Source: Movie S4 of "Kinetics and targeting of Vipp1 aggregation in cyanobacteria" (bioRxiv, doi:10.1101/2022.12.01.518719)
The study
The authors follow Vipp1, a protein involved in maintaining and repairing thylakoid (photosynthetic) membranes, in living cells of the cyanobacterium Synechococcus sp. PCC 7002. The strain carries Vipp1 fused to superfolder GFP in addition to its native Vipp1. They film it during normal growth and after damaging small spots with a laser.

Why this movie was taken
It tests two damage sites in one cell. A cell without GFP puncta, on an agar pad, received a 2 ms pulse of 405 nm laser light at its top end and then, 100 ms later, an identical pulse at its bottom end. Confocal images, single panel, colours overlaid: phycobilin fluorescence red (with some chlorophyll contribution), chlorophyll fluorescence blue, Vipp1-GFP green; red plus blue looks magenta or purple. Imaging began immediately after stimulation; 15 frames, 3 min apart, 42 min in total. No clock or scale bar is visible in the frames supplied.

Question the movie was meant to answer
How is Vipp1-GFP distributed in the cell over time after two ends are hit almost simultaneously, and do the two sites behave alike or differently?

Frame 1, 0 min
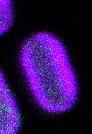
This rod-shaped cyanobacterium carries its photosynthetic machinery in thylakoid membranes layered beneath the cell envelope. Chlorophyll sits in the photosystems within these membranes, and phycobilisomes, the phycobilin antennae, dock on their cytoplasmic face. The overlapping pigment signals therefore form a shell around a pigment-poor central cytoplasm, which houses the nucleoid and carboxysomes. Vipp1 belongs to the ESCRT-III superfamily. In a related cyanobacterium, Vipp1-GFP is dispersed in unstressed cells and gathers into puncta within 30 min of high-light stress (PMC6755745); in vitro it builds rings, rods and membrane coats. The experiment asks whether two injuries, 100 ms apart at opposite ends, recruit this shared pool equally or compete for it.

The cell has just been hit, and Vipp1 has not visibly responded: its GFP is dispersed and grainy, mostly in the central cytoplasm, with no clear punctum at either end. Assembly evidently takes longer than the time from pulse to first image. The thylakoid shell is continuous along the flanks and around the lower end, but both pigments dip at one shoulder of the upper pole, where chlorophyll is about a third dimmer than on the other half of that pole. The pulse may have bleached pigment or disrupted membrane there, more strongly than at the lower end, although without a pre-pulse frame a natural gap in thylakoid packing or a tilted cell could explain it. An unhit neighbour shows more dispersed Vipp1-GFP and a bright spot in its interior, so expression varies between cells and Vipp1 can cluster without a pulse.

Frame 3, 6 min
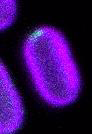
Vipp1 has been recruited to one injured end only. By 3 min, Vipp1-GFP forms a compact patch on the shoulder of the upper pole, already near full strength; at 6 min it is still there, only slightly stronger and elongated along the cell edge. The patch lies where the pigment signal is thin, so Vipp1 is probably assembling into oligomers on disrupted thylakoid or adjacent membrane. In vitro, Vipp1 prefers highly curved or perturbed membrane (PMC11919738). The lower pole, hit 100 ms later, shows no clear patch, and its thylakoid shell looks continuous.

Dispersed Vipp1-GFP in the central cytoplasm has fallen by about half, as expected in direction if the patch draws on the existing pool. However, the unhit neighbour's dispersed signal drops by about 40%, while pigment in both cells does not dim. Much of the fall is therefore probably a change in the GFP signal itself, such as bleaching or varying excitation, rather than lost focus; only the hit cell's slightly larger drop can be credited to recruitment.

Diffusion across a bacterium generally takes seconds, so distance alone should not starve the lower site. One possibility is that the first site nucleated early and its cooperative growth captured the available pool. Unequal damage, which the deeper pigment dip at the upper shoulder favours, or a lower patch outside the focal plane could also explain the asymmetry.

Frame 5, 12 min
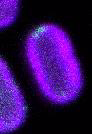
Vipp1 is still concentrated at the upper injury, and the lower end may only now be starting to respond. The upper patch has stayed on the same shoulder of the pole since 6 min with almost the same total Vipp1-GFP, though it is a little less intense at its core. Recruitment there has therefore reached a plateau, with subunits probably leaving about as fast as they arrive, or with the available binding sites full.

At 12 min, a faint, grainy Vipp1-GFP accumulation lies at the inner edge of the lower thylakoid shell; it was not distinct at 9 min. If it persists, the lower site was delayed rather than ignored, as expected if subunits released or left over from the first site can nucleate a second. One weak frame cannot establish that.

The unhit neighbour's dispersed Vipp1-GFP has become more visible again, so its earlier dimming was not simply bleaching; pigment did not dim with it, which also argues against focus and for a varying GFP signal level. Measured against that neighbour, the hit cell's dispersed Vipp1-GFP is about a third lower than at the start. Partial depletion of the pool is therefore plausible, but much Vipp1 remains dispersed, so the pool is not exhausted.

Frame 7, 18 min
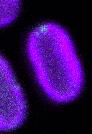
Vipp1 is now leaving the upper injury, while the lower end holds only a weak trace. The upper patch loses Vipp1-GFP from its flank side first: at 12 min it stretched along the shoulder, by 15 min its stronger part lay nearer the pole tip, and at 18 min a smaller, dimmer patch is left there with about a third less Vipp1-GFP than at 12 min. Oligomers are probably disassembling, or being lost faster than they are replaced. The neighbour's dispersed Vipp1-GFP falls only modestly over the same interval, so a general signal change does not explain most of the loss.

Both pigments have meanwhile partly filled in at this shoulder. Chlorophyll there is about a third brighter than at the start and phycobilin about a fifth, and both now come close to the adjacent flank. Vipp1 is thus departing as the thylakoid signal returns, which fits membrane being restored, although recovery of bleached pigment or a change in the cell's tilt would look similar.

The faint lower accumulation weakens at 15 min and is barely distinct at 18 min, but a slight excess of Vipp1-GFP remains at the same place, above its level before 12 min. The delayed response is therefore weak and unsettled rather than excluded. Subunits leaving the upper patch have not yet visibly gathered at the lower end.

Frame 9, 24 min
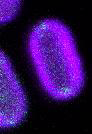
Vipp1 is now gathering at the lower end as it continues to leave the upper injury, so the balance between the two sites is shifting. Vipp1-GFP is faint along the inner edge of the lower thylakoid shell at 21 min and forms a small, grainy cluster there by 24 min, close to the weak accumulation seen at 12 min. The cluster holds about five times the trace present at 18 min. Over the same 6 min the upper patch loses nearly half of its Vipp1-GFP while staying in place, and by 24 min the lower site holds the larger share.

Loss above and gain below thus overlap in time and are similar in size, as expected if subunits shed from the upper patch are recaptured at the second injury. They could equally join from the dispersed pool, and slower development of membrane damage at the lower end would also delay its response; no subunit is followed from one site to the other.

Caution is needed: the unhit neighbour also gains a Vipp1-GFP cluster at its lower end, and dispersed signal rises in both cells without any matching rise in pigment. A varying GFP signal level may contribute, and Vipp1 may also cluster at poles without a laser hit. A general brightening cannot, however, explain one site rising while the other falls. Persistence would strengthen the case for recruitment.

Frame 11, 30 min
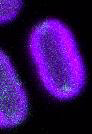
Vipp1 now holds a persistent assembly at the lower end, which makes a delayed response there more convincing. The grainy cluster of 24 min becomes compact and brighter at its centre by 27 min and keeps its place at 30 min, though with a softer core. Its total Vipp1-GFP hardly changes after 24 min, so net recruitment has largely finished and the cluster is mainly condensing. The unhit neighbour's polar cluster has dispersed by 27 min even as its general Vipp1-GFP stays visible, so brief clustering or a general signal change explains the lasting lower site less well.

At the upper injury, Vipp1-GFP is fainter and more spread along the shoulder by 30 min. The lower assembly now holds roughly twice as much Vipp1-GFP as the upper remnant, so the reversal that began around 24 min is established. The lower gain coincided with continuing upper loss, as expected if upper oligomers release subunits that the lower site captures, but slowly developing damage could also set the delay; no direct transfer is visible. The lower assembly sits on the inner edge of a continuous thylakoid shell, perhaps because Vipp1 is binding locally stressed membrane rather than filling an obvious gap.

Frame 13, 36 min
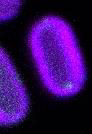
Vipp1 stays assembled at the lower end while the upper injury holds only a diffuse remnant. The lower Vipp1-GFP cluster keeps its position on the inner edge of the thylakoid shell at 33 and 36 min. Its Vipp1-GFP holds steady even as the dispersed signal in both cells drops by more than a third at 36 min, so a general signal rise cannot account for it. Its oligomers are probably stably bound there, or replaced as fast as they leave.

The upper shoulder brightens at 33 min and fades by 36 min, but dispersed Vipp1-GFP in the hit cell and the unhit neighbour rises and falls with it while pigment stays level. This is more likely a varying GFP signal level than a second round of recruitment. The redistribution toward the lower end seen by 30 min is maintained.

Chlorophyll and phycobilin at the upper shoulder now match the adjacent flank, so the pigment dip of the first frame has filled in as Vipp1 has declined. That fits restored thylakoid, though pigment returning does not show that the membrane is sealed. Two assemblies coexisting for over 10 min also argues against strict winner-takes-all competition, though a limited pool could still shape their sizes.

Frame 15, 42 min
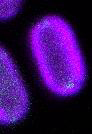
The cell ends the movie with Vipp1 still unequally divided: a compact assembly at the lower end and a faint remnant at the upper injury. The lower Vipp1-GFP cluster loosens slightly at 39 min and is sharper at 42 min, but it stays on the same inner edge of the thylakoid shell, so its oligomers are probably anchored to membrane there. The upper remnant is a little more distinct at 39 min, then diffuse again; it holds only about a fifth to a quarter of the patch's peak Vipp1-GFP.

The two sites therefore respond on different schedules: early recruitment and substantial loss above, late but lasting accumulation below. A shared pool could link them, but unequal damage fits too, and subunit transfer was never seen. The unhit neighbour again shows a faint focus near its lower pole at 39 and 42 min, close to its brief cluster of 24 min. Polar clustering therefore needs no direct pulse, and what sets the hit cell's lower site apart is that it is brighter and continuously present. Pigment at the upper shoulder remains level with the adjacent flank, which fits recovery of the thylakoid there without proving that membrane function is restored.

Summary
Vipp1, an ESCRT-III family protein, is dispersed in unstressed cells of a related cyanobacterium and gathers into puncta under stress (PMC6755745). This cell began with dispersed Vipp1-GFP, no clear punctum and a pigment dip at one shoulder of the upper pole. By 3 min Vipp1 had gathered in a compact patch there, already near full strength. The patch held a plateau through 12 min, lost about a third of its Vipp1-GFP by 18 min and well over half by 24 min, and ended as a faint remnant. At the lower end, a faint accumulation appeared at 12 min and faded to a trace by 18 min. A cluster grew there at 21–24 min, while the upper patch was still losing Vipp1, then compacted and persisted to 42 min on the inner edge of a continuous thylakoid shell. Oligomers probably assembled at each site and partly disassembled above. Dispersed Vipp1-GFP fell more in the hit cell than in its unhit neighbour, consistent with partial pool depletion, but the signal level varied in both. Pigment at the upper shoulder filled in to match the adjacent flank, mostly in the first 20 min; this fits thylakoid recovery but does not prove repair.

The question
Partly answered. Near-simultaneous pulses did not produce matching responses. Vipp1-GFP accumulated first at the upper end (3–12 min) and declined there from 15 min. It built up at the lower end from 21–24 min, held the larger share by 24 min and about twice the upper amount by 30 min. Both ends held Vipp1 together from 21 min on, so one site does not wholly exclude the other. Upper loss and lower gain overlap between 18 and 24 min, which favours sequential use of a shared pool. In the study's comparison movie, where 405 nm light hit only one end and 640 nm light the other, the 405 nm patch persisted throughout and the other end built none. The late lower cluster is thus unlikely to be routine polar clustering, and the second 405 nm injury may have helped draw Vipp1 from the first. Unequal or slowly developing damage remains possible, and the deeper initial pigment dip above supports unequal damage. This is one cell per condition, with weak signal, no pre-pulse frame and no tracking of subunits.

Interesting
1. The upper patch sits over the outer part of a shell that began pigment-poor, the lower cluster on the inner edge of an apparently intact shell. Vipp1 may bind different membranes or kinds of damage at each end; in vitro it prefers curved or perturbed membrane (PMC11919738). Moderate confidence in the positions, low in the meaning. Test with membrane dye and correlative electron tomography.

2. Upper pigment returns while Vipp1 is still there and then leaving. Vipp1 may hold damaged thylakoid until it is restored, then be released for the second site. Moderate confidence in the timing, low in the cause, because bleached pigment may simply recover or the cell may tilt. Test with pre-pulse imaging, swapped pulse order and a membrane-integrity reporter.

3. The unhit neighbour has an interior Vipp1-GFP spot at 0 min and a polar cluster at 24 min that disperses by 27 min, with a faint focus at the same pole at 39–42 min. Clusters may form spontaneously at favoured membrane and persist only where it is damaged, although stray light or imaging stress could trigger them. Moderate confidence in the 24 min event, low in the later focus and the cause. Compare cluster lifetimes in distant unhit cells, and use FRAP to measure subunit exchange.

